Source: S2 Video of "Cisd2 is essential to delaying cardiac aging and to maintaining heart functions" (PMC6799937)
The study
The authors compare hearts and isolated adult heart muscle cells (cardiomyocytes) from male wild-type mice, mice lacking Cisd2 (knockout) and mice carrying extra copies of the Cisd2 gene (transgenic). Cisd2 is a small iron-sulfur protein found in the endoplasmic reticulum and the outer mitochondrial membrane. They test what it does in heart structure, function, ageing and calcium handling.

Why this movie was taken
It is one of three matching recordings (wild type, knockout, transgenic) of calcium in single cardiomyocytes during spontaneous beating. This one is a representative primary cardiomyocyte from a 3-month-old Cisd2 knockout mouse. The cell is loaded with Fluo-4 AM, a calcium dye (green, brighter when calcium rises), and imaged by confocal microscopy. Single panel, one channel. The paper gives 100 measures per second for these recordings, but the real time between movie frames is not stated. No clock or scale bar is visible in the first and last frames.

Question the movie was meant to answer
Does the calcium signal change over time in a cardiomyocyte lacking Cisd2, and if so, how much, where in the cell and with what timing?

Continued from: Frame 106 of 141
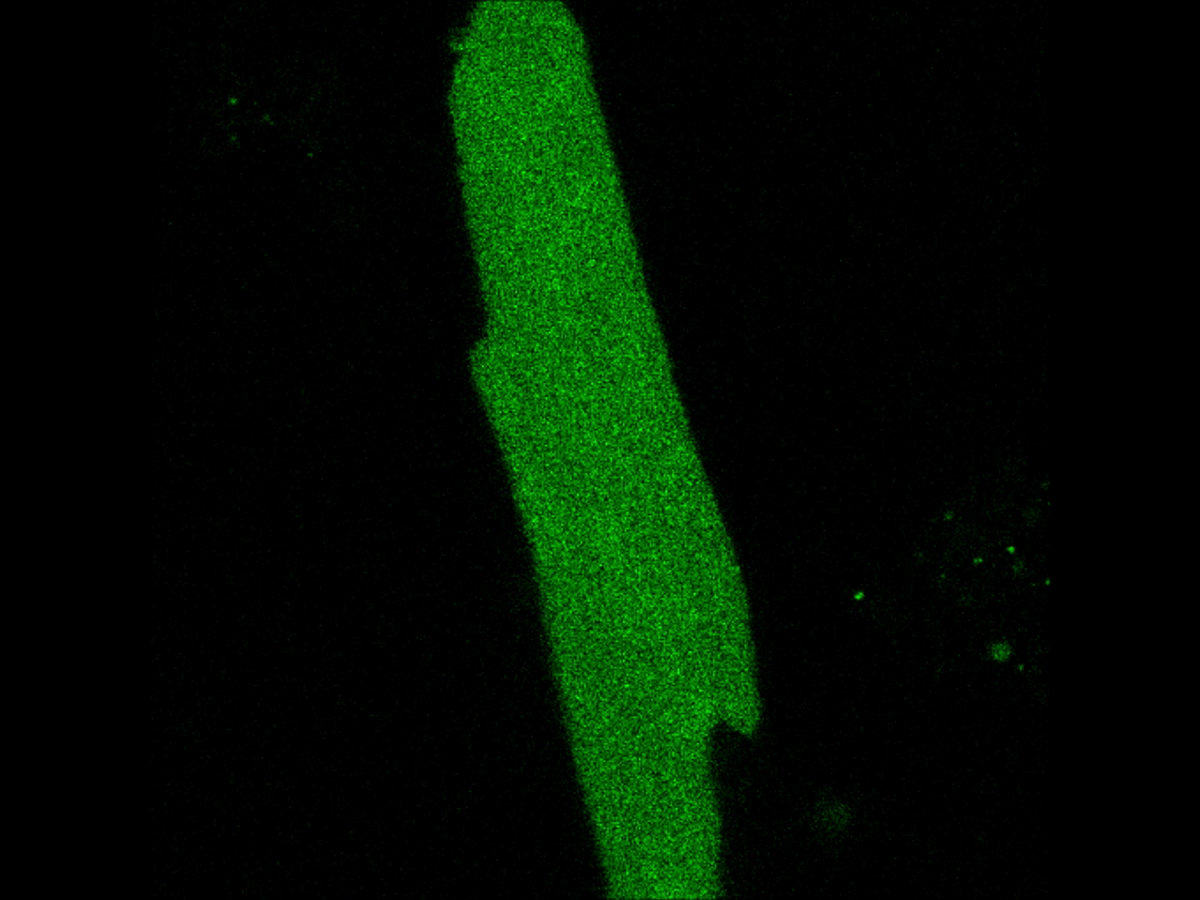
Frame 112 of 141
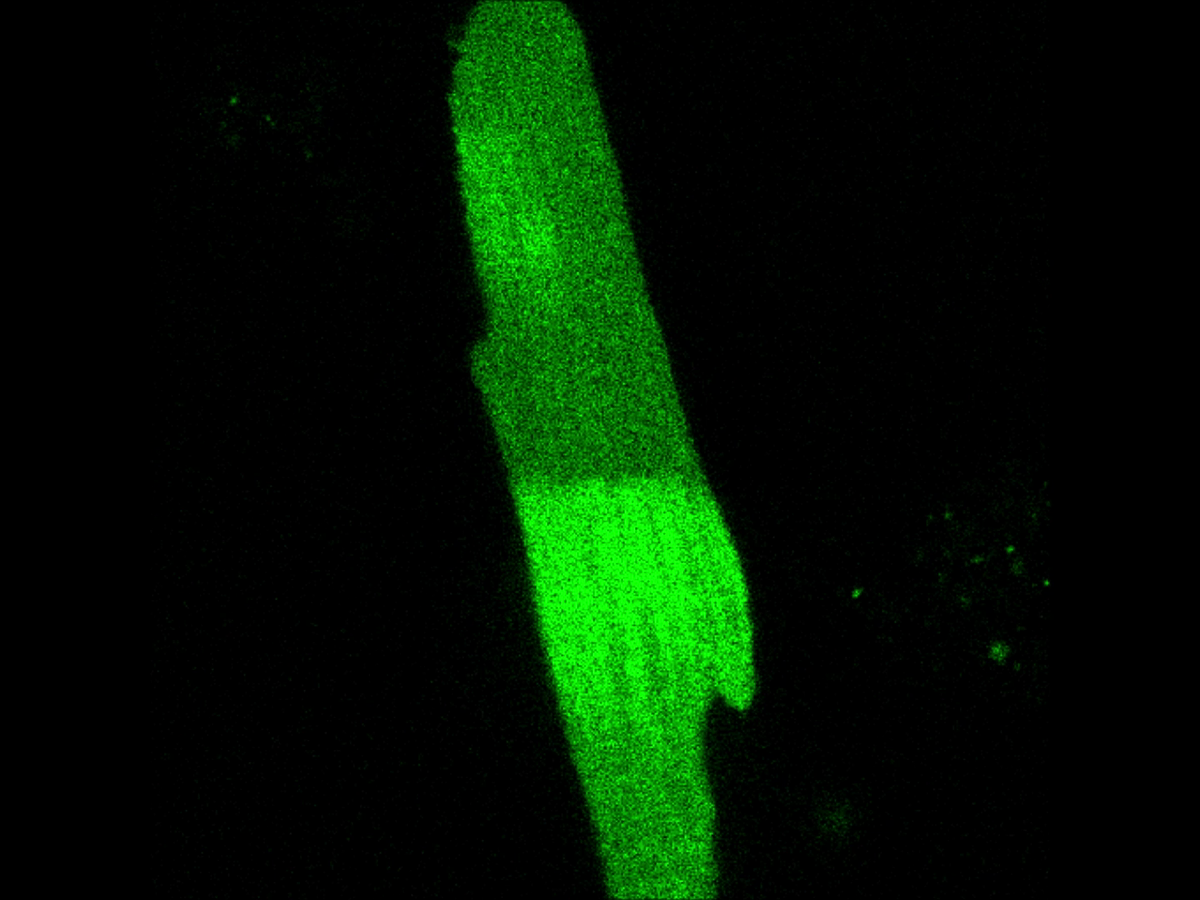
The knockout cell rests briefly with low, even calcium, then fires a sixth large release, again after local activity in the upper cell. Fluo-4 rises strongly along one side between the tip and the upper shoulder, reaching partway across the cell. That region was also active before the fourth release and weakly before the fifth, so its ryanodine receptors are probably easily triggered, perhaps because the local store refills early or the receptors are sensitised.

The rest of the upper cell stays dim, and Fluo-4 then jumps across the full width at another straight, scan-aligned edge. A near-synchronous, probably action-potential-driven release fits best; inward sodium-calcium exchange current from the patch could have triggered it. The lower shoulder moves toward the cell centre as the myofilaments shorten, while the signal fades below, probably as calcium is removed during the scan.

This release comes about 15 movie frames after the last, against about 24 before the fourth, so spontaneous beating is irregular. One knockout cell cannot tie that to Cisd2.

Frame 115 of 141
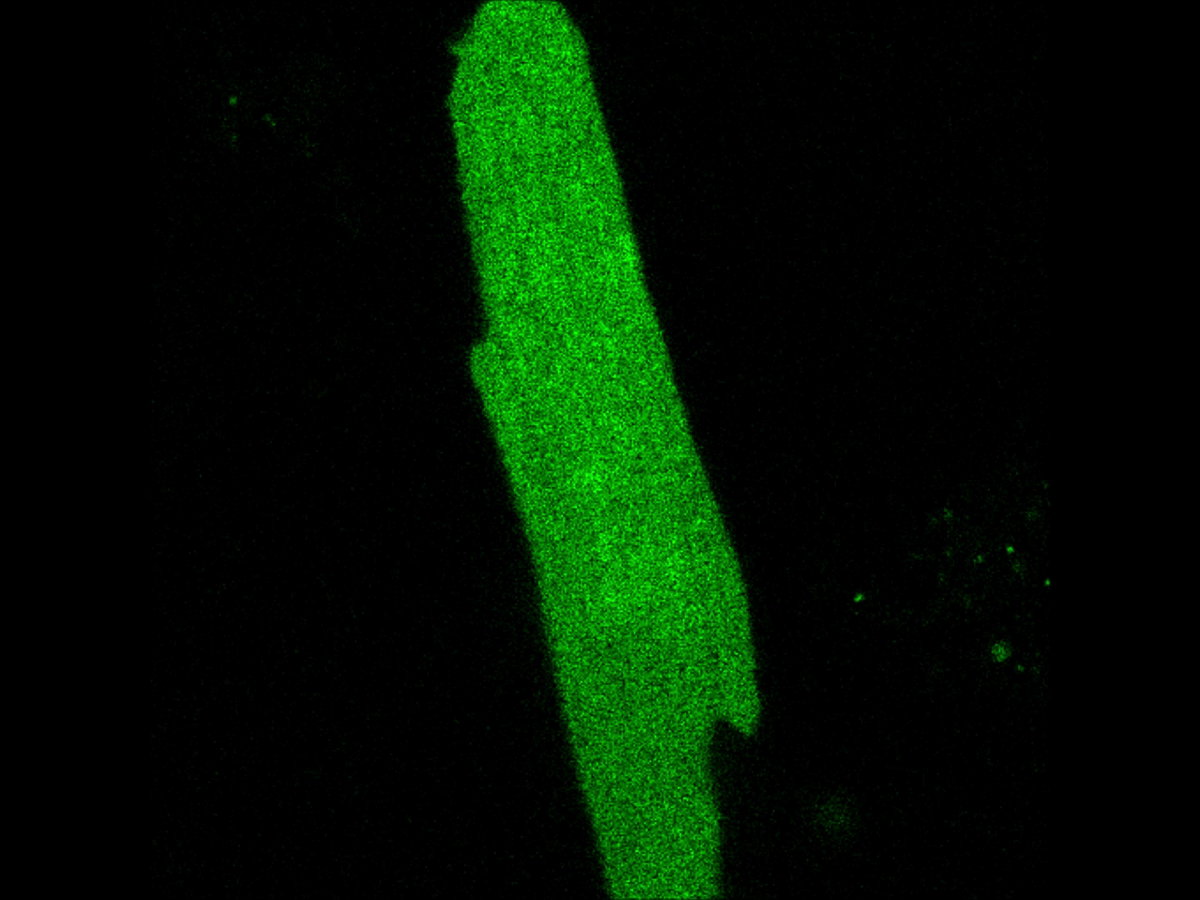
The knockout cell has cleared most of its sixth release, without a strong secondary one so far. Fluo-4 has fallen steeply from near-saturation in the middle and lower cell, presumably as SERCA refills the store and the sodium-calcium exchanger expels a smaller share. The lower shoulder has moved back away from the cell centre, so the myofilaments there have relengthened.

Recovery is incomplete and uneven. The upper stretch that was dim before the jump is now brighter, probably because it joined the release after its part of the scan had been read. The one-sided patch no longer stands out, which fits full-width release overtaking the local one, though diffusion could also have evened it out. The tip is about 30% above rest, but the upper cell below it, read later if the scan runs downward, reaches about 45% before the signal declines nearly to rest at the lower end. Several small patches stand out mid-cell and along one upper edge. As after the second beat, the upper cell may clear more slowly, or ryanodine receptors may be releasing weakly again. With an unknown scan time, clearance speed, and any effect of Cisd2 loss on it, cannot be given.

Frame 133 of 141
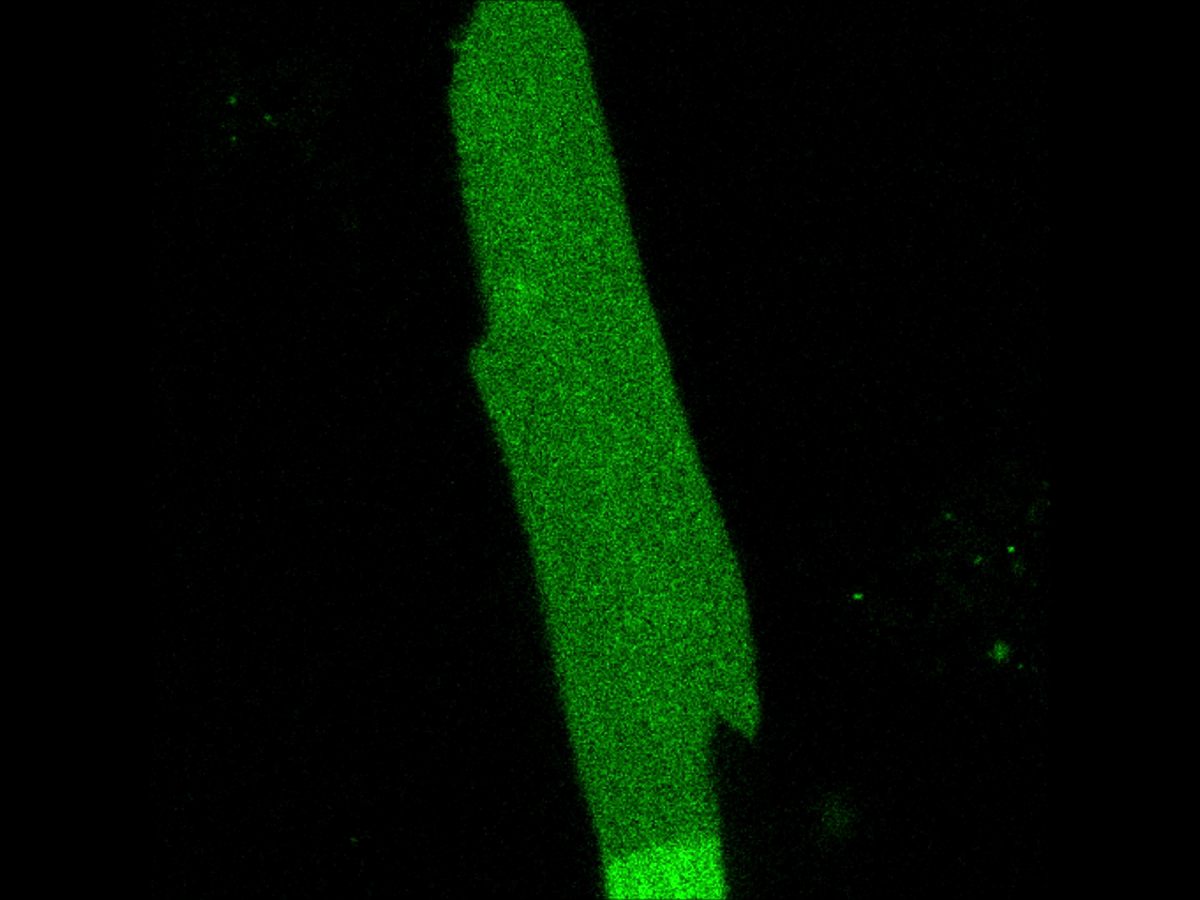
The knockout cell finishes clearing its sixth release, then starts a seventh at its lower end. Fluo-4 falls to a low, nearly even level as SERCA and the sodium-calcium exchanger presumably take over, so strong secondary release has followed four of six events.

Rest is not quiet. A local rise of about 40% appears level with the lower shoulder but well inside the cell, away from the edge site seen earlier. A stronger one then appears a little above the shoulder, at the same place as the weak rise before the fourth release. Both vanish without spreading, so those ryanodine receptor clusters probably failed to recruit their neighbours. A weaker one now lies above the upper shoulder. The return to the same spot suggests an easily triggered cluster there.

The new release fills only the lowest visible part, and its slightly uneven front runs across the tilted cell axis, as in the third event. This fits a calcium wave entering from out of view, although release caught late in a scan remains possible. The lower shoulder has not moved appreciably, so shortening is not yet visible there. Recurrence at this end suggests an easily triggered region, but does not show that Cisd2 loss causes it.

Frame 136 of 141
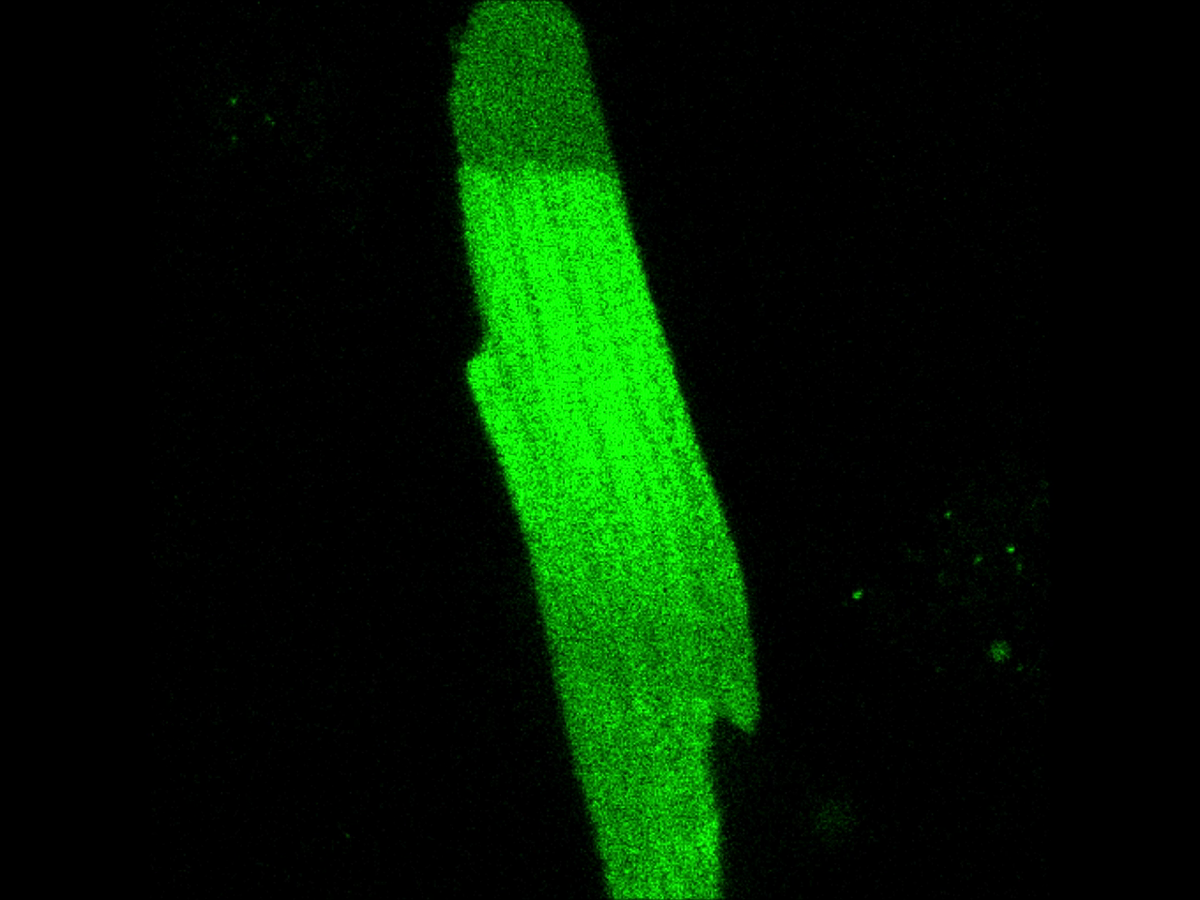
The knockout cell's local release at its lower end is followed by a seventh cell-wide release. The upper end is still at low calcium when it is read, so the lower release had not yet engaged the whole cell. This makes my alternative for the last frame, a cell-wide release caught late in the scan, unlikely. Fluo-4 then jumps across the full width at a straight, scan-aligned edge, again favouring near-synchronous release. The wave's calcium probably drove inward sodium-calcium exchange current that triggered an action potential, but voltage is not recorded and coincidence is possible.

The upper shoulder shifts toward the cell centre as the myofilaments shorten. Fluo-4 fades below the jump, presumably as removal proceeds during the scan, then rises slightly toward the lower end. Extra calcium from the earlier wave or renewed release there could explain that. The sequence shows an early local trigger site, but not that Cisd2 loss created it.

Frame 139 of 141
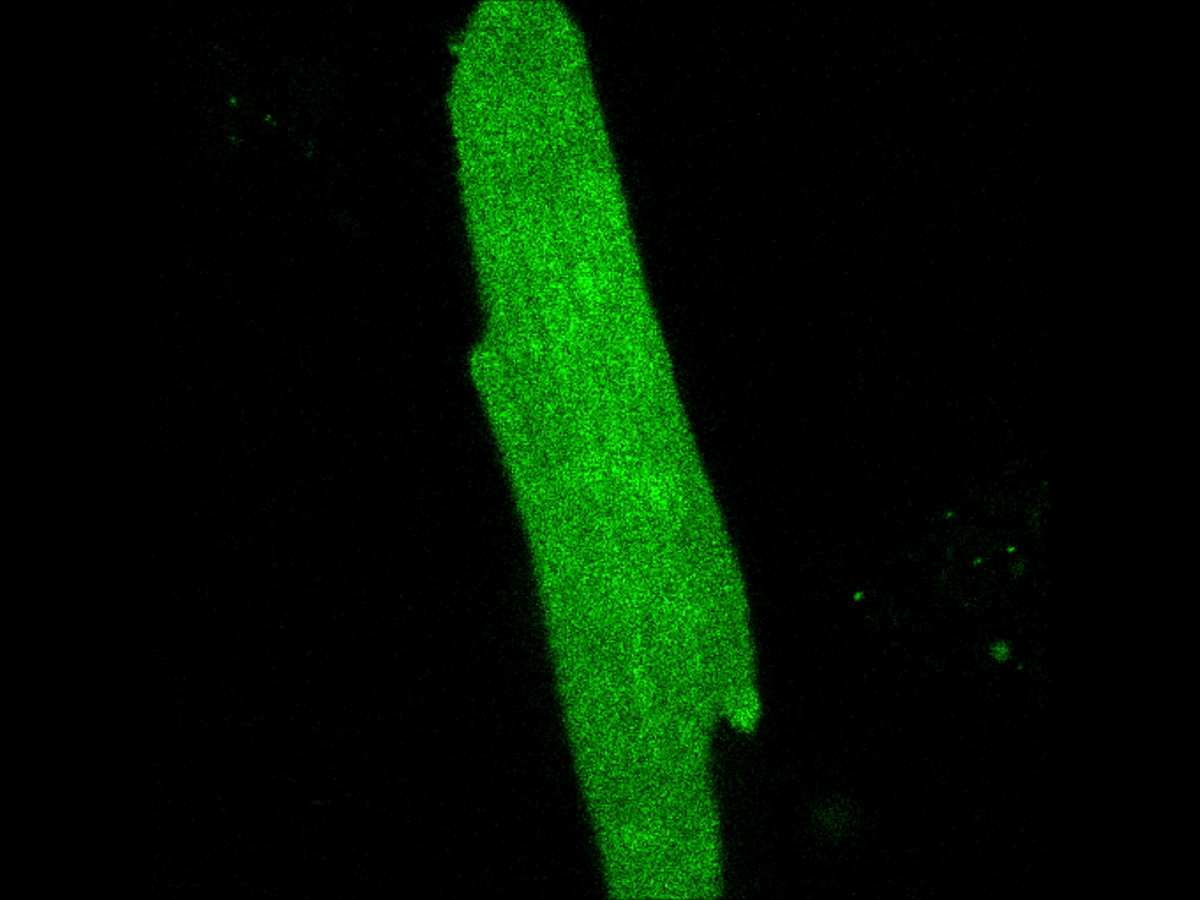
The knockout cell has partly cleared its seventh release and relaxed. Fluo-4 has fallen steeply from near-saturation in the upper and middle cell, presumably as SERCA refills the store and the sodium-calcium exchanger expels a smaller share. The upper shoulder has moved back almost to its resting place, so the myofilaments there have relengthened.

Much calcium remains, more on average than one scan after the second or sixth release. The tip is only about 20% above rest, but the upper and middle cell, read later if the scan runs downward, are still about 50% above rest, and the level then declines toward the lower end. The rise seen there has subsided. Either the upper and middle cell clear calcium more slowly than the tip, or ryanodine receptors have released again there. A weak secondary release therefore cannot be excluded.

Patches persist in the upper and middle cell, and the tip of the lower shoulder stands out, near but not at the recurrent site beside it. Ryanodine receptors may be reopening there, or calcium may be clearing more slowly. The scan time is unknown and the bright scan was repeated before this drop, so clearance speed cannot be given, and a Cisd2 effect still needs the wild-type cell.

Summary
Calcium-induced calcium release drives this cell's beats: in heart muscle generally, ryanodine receptors empty the sarcoplasmic reticulum, myofilaments shorten, and SERCA and the sodium-calcium exchanger then lower calcium. Times are movie frames, because real time is unknown; each scan is shown for three frames and is read from the upper end downward.

The knockout cell rested with nearly even Fluo-4 signal and a few small local rises through frame 19, then fired seven large releases, first seen at frames 22, 37, 55, 79, 97, 112 and 133. Most showed a jump across the cell's width at a scan-aligned edge, fitting near-synchronous and probably action-potential-driven release. The third and seventh began at the lower end with a front across the cell axis, more like a wave, before involving the rest of the cell. Small shoulder or tip movements showed shortening and relengthening.

Calcium rose strongly again before full recovery after the first, third, fourth and fifth events (frames 25–28, 61–64, 82–85 and 100–103). After the second, sixth and seventh (40, 115, 139) the upper cell stayed more raised than the tip read before it, which could be slow clearing or a weak renewed release. The cell still returned close to rest after the first six; the seventh was incompletely cleared at frame 139.

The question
The movie answers largely for this cell. Calcium changes from a low, even level (frames 19, 106) to peaks of at least 2.2 times rest (37, 97, 112, 136); about a third of the brightest regions is at the recording ceiling, so true peaks are higher. Location varies from local rises (79, 112, 127, 133) to the whole visible cell. Large releases were first seen 15–24 movie frames apart, with secondary releases between some. After a clean jump, calcium fell to half its rise within about 0.13–0.23 of a scan, if release was uniform along the cell. Without the scan time this is not a rate.

The matching wild-type cell behaved differently: its raised scans were mostly followed by one within about 6% of rest, and only two pairs of consecutive scans were clearly raised, each showing separate bright zones. The knockout cell stayed at least 20% above rest, on whole-cell average, for one to three further scans after each of its first six events, counting the wave-like third from its spread through the cell. The transgenic cell also released repeatedly, but mainly as separate local or travelling fronts with resting stretches between. These are one cell each, with unknown scan times, so the difference fits, but does not prove, an effect of losing Cisd2.

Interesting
1. Strong secondary release followed four of the first six events. It could mean store overload, sensitised ryanodine receptors or weakened reuptake; Cisd2 has been reported to bind Serca2a in cardiomyocytes and affect its control through oxidation (PMC7731030). I am fairly sure calcium rose again, but unsure whether by waves or weaker beats. Fast line scans with a voltage dye would separate these; caffeine pulses would measure store content.

2. Several sites recur: one side of the upper cell (frames 28, 79, 82, 103, 112, weakly 97), the edge beside the lower shoulder (49, 88) and a spot just above it (73, 127). These may be easily triggered receptor clusters. Confidence is moderate to good, since the rises stand clear of the noise. Mapping spark sites, then staining ryanodine receptors and T-tubules in the same cell, would test this.

3. Release at the lower end preceded wider release twice (55–58, 133–136). In other mouse myocytes, waves can depolarise the cell to threshold, and the triggered action potentials then cause synchronized release (PMC3857829). The order here is fairly secure, the cause a guess. Simultaneous voltage and calcium recording, with acute exchanger block, would test it, checking that the block does not itself overload the store.

